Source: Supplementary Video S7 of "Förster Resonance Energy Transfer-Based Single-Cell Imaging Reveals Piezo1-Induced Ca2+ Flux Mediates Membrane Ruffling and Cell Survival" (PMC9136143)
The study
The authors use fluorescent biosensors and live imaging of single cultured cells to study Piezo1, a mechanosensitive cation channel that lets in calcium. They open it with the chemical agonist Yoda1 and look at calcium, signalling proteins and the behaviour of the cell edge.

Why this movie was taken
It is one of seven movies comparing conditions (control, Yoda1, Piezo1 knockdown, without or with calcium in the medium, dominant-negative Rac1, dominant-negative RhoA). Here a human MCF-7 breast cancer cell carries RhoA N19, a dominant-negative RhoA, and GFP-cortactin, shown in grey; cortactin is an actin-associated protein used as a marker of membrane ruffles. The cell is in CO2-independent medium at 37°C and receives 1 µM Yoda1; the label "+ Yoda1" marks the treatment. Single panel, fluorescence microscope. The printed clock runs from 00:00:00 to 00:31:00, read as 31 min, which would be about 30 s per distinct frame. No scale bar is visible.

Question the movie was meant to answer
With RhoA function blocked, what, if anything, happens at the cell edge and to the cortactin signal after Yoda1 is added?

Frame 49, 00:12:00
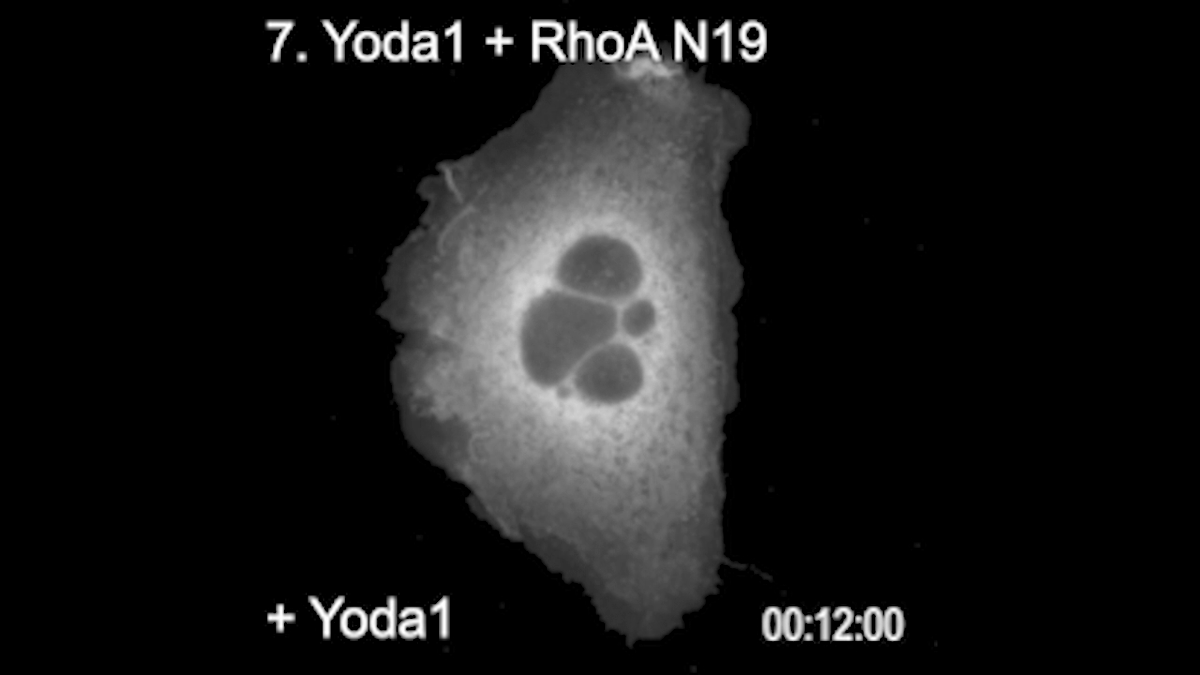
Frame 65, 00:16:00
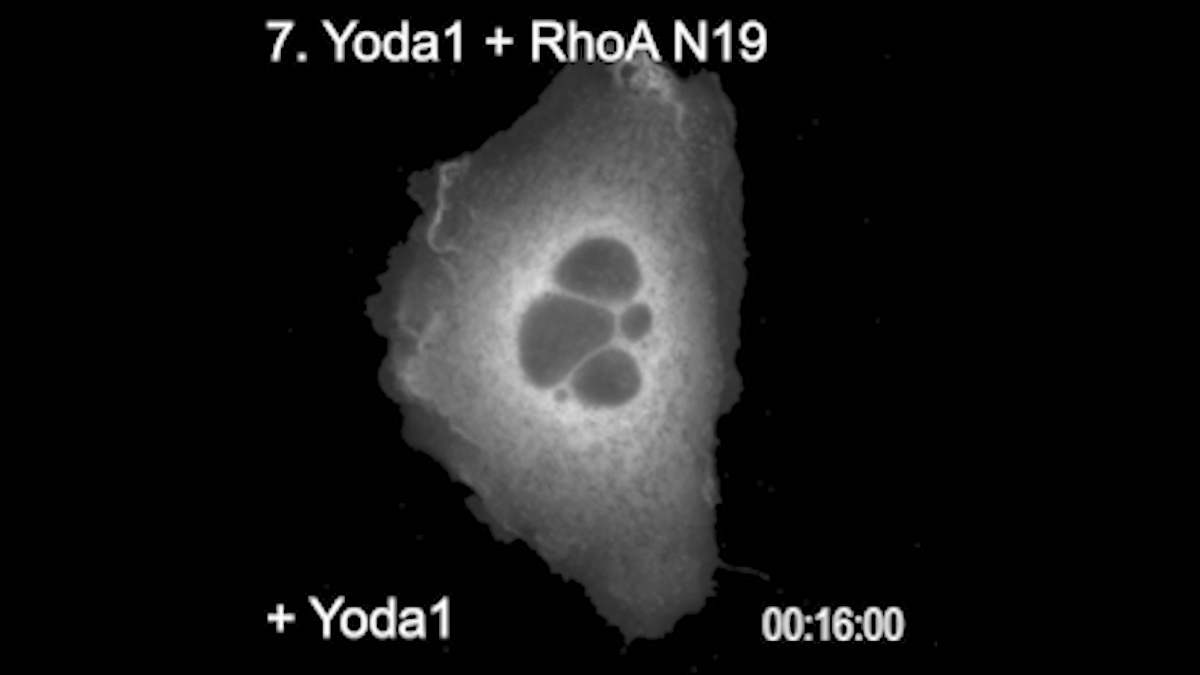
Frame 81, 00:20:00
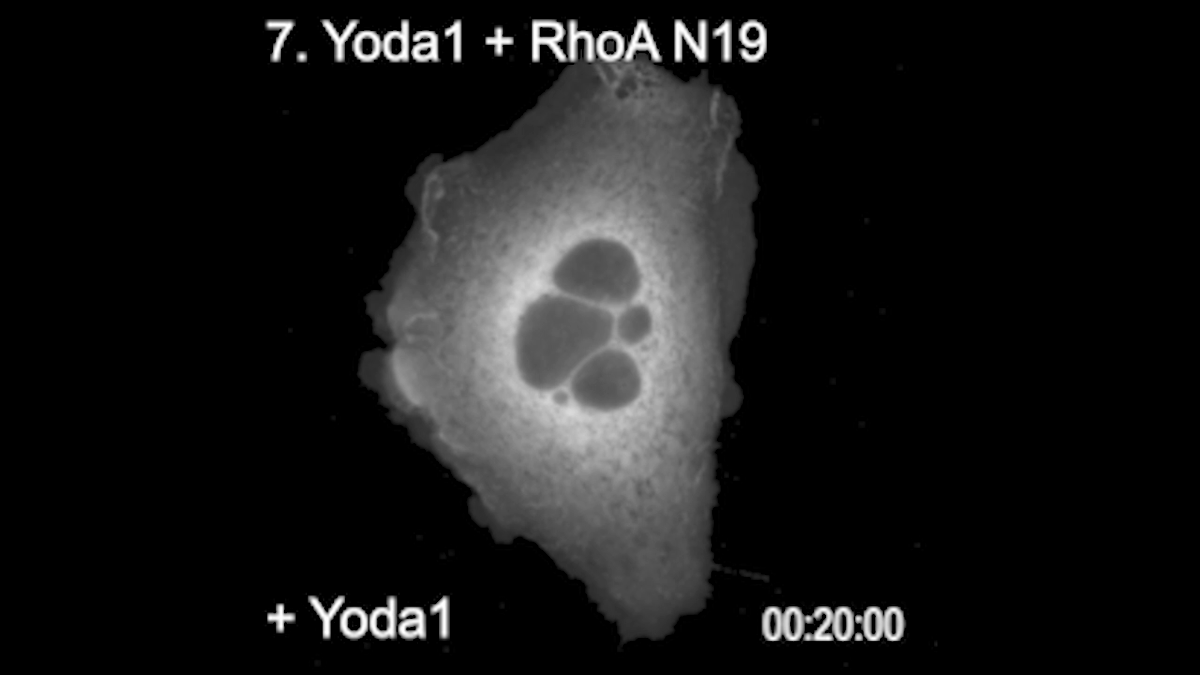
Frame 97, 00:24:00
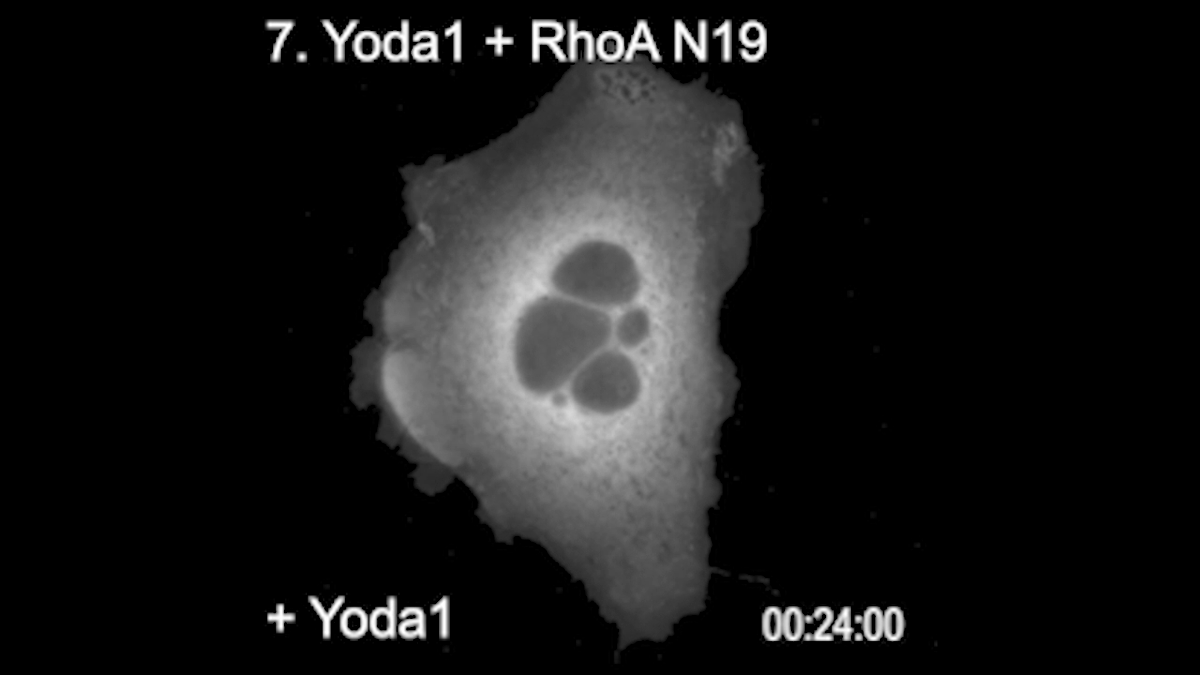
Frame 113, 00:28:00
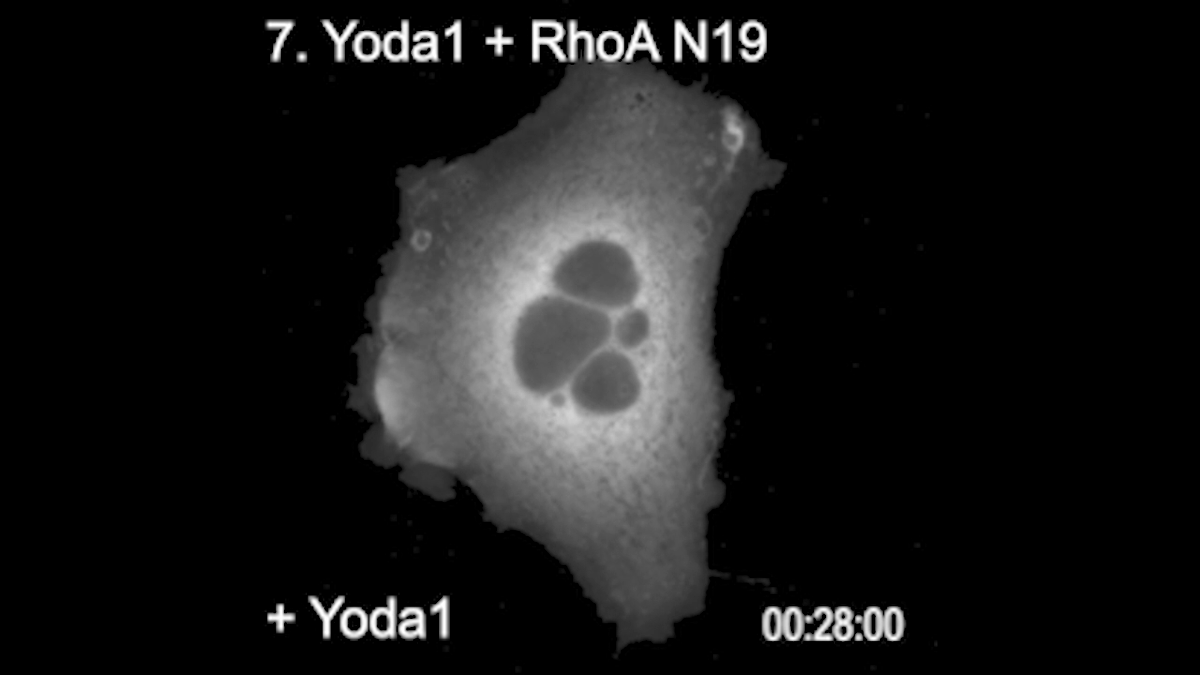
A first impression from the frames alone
A cluster of dark rounded spaces outlasts its fold and is then mostly lost within half a minute. Seen: dark spaces appear within the fold from about 13:00 and remain visible as a cluster after its cortactin strands fade. They are present at 27:00 and mostly gone by 28:00, and the earlier note places the loss between 27:00 and 27:30. A few small dark spots remain. Inference: joint loss suggests connected cups reopening to the medium, or vesicles collapsing or fusing together, because independent vesicles would be expected to leave at different times. Uptake has not been shown.

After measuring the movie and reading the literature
Dark pockets left by a fold vanish together
In one cancer cell given the Piezo1 opener Yoda1 while carrying blocked RhoA, a cluster of micrometre-sized dark pockets left behind by a membrane fold lasted about ten minutes, and then its outer half, which by then looked joined together, disappeared within 30 seconds while a few neighbouring pockets stayed.

After Yoda1, the upper pole of this RhoA N19 cell raises a bright cortactin fold. Dark rounded spaces appear inside it from about 12.5-13 min. When the bright strands fade at 17-20 min the spaces remain as a cluster of roughly ten, about 1-2 um each, until 27 min (scale from Figure 8C).

The sudden loss is real in this one cluster. Dark area falls from 354 to 109 px2 between 27.0 and 27.5 min and stays at 81-97 px2 from 28.0 min to the end. The nuclear edge, a juxtanuclear vacuole and registration are steady across that step, and the surviving spots deepen, so it is not global defocus or drift. A local focus change is not excluded.

Three details qualify it. The loss is of the tip-side half (222 to 0 px2); the other half loses 23 px2 at that step and leaves two spots until 31:00. The lost half had been dimming for about a minute, and at loose thresholds 23-29% of its area remains faintly at 27.5. And the left spots look joined by 27.0: one component at the 8-12% thresholds and 216 of 222 px2 at 15%, but two components at 20%. The first reader's argument, that independent vesicles would not leave together, is weakened because the lost spaces may already have been one.

My reading is that the fold made small fluid-filled pockets and that the joined ones opened to the medium, at slightly under even odds. Collapse of closed vesicles, flattening of unsealed folds and local defocus remain. No fluid tracer, membrane dye or z-stack exists, so uptake, sealing and release are untested.

Pockets also form in folds in Video 5 (Yoda1 with calcium, no RhoA N19), where an edge-side one fades over two minutes while its inner neighbour shrinks and survives. That is 1 of 5 other movies for pockets and 0 of 5 for joining and one-step loss; none were seen at sampled frames of Videos 2, 3 and 6. Nothing can be said about RhoA or Piezo1 as the cause.

The source-paper passages read, Figure 8 and Figure S6 give ruffling velocity and expression only. The nearest known result is ruffles that round up, fail to seal and collapse under PI3K inhibition; fusion and regurgitation of macropinosomes and osmotic shrinkage are also known. Yoda1 is reported to inhibit EGF-driven macropinocytosis in A431, which this movie cannot test. A confirmed but modest new case of a known kind.

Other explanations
(a) Closed vesicles collapsing by water loss or tubulation, about 25%. For: macrophage macropinosomes shrink to about 20% of volume between 5 and 15 min (PMC9203271); gradual loss of depth; inner Video 5 pocket shrinks. Against: last step under 30 s for 222 px2, neighbours hardly shrink in that step. (b) Never-sealed dorsal folds or a fenestrated veil that flattened, about 18%. For: gradual dimming, faint remnant. Against: long life after the cortactin strands fade. (c) Local move out of the focal plane or a thin fold over the spots, about 8%. For: single plane; bright patch under the lettering at 26.5-28.5; faint remnant at 8-12%. Against: neighbours 10-20 px away deepen, focus measures flat, no return in 3.5 min. Not excluded without z-stacks. (d) Display, compression or splice artefact, about 2%: regular frame differences, control vacuole unchanged. (e) Independent vesicles moving inward together, about 2%: none found in the box below.

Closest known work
Nearest: PMC8355319 (opened, passages): lattice light-sheet in macrophages; under LY294002 ruffles that look closed, even spherical, fail to seal and collapse back into the surface. Same: ruffle-made pocket vanishing in place. Differs: macrophages, PI3K inhibitor, single events, 3-D membrane marker. Left as new: only that part of a cluster lasting about ten minutes, seen with Yoda1 and RhoA N19 in one MCF-7 cell, was lost in one 30 s step. PMC4179697 (opened, passages): review; many ruffles recede, early macropinosomes fuse homotypically, A431 macropinosomes are regurgitated. PMC9203271 (opened, passages): osmotic shrinkage over 10 min, slower. PMC9012786 (opened, passages): Yoda1 inhibits EGF-induced ruffling and dextran uptake in A431 through Piezo1; different cell and stimulus, uptake not measured here. PMC9630563, PMC8590015: search abstracts only.

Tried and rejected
First dark-spot measure (black top-hat) was contaminated by the cell edge and background (maximum 1.0), so replaced by masked local contrast; only its focus measure is used. A check gave no output and was rerun as checks. Global focus jump, drift, splice: rejected. Whole-cluster loss in one step: rejected; only the tip-side half. The argument that joint loss needs synchronous independent events: weakened by apparent joining beforehand, which itself fails at the 20% threshold. Attribution to RhoA block: unsupported, since fold-born pockets also form in Video 5 without it. Mean intensity as a test of reopening against collapse: uninformative.

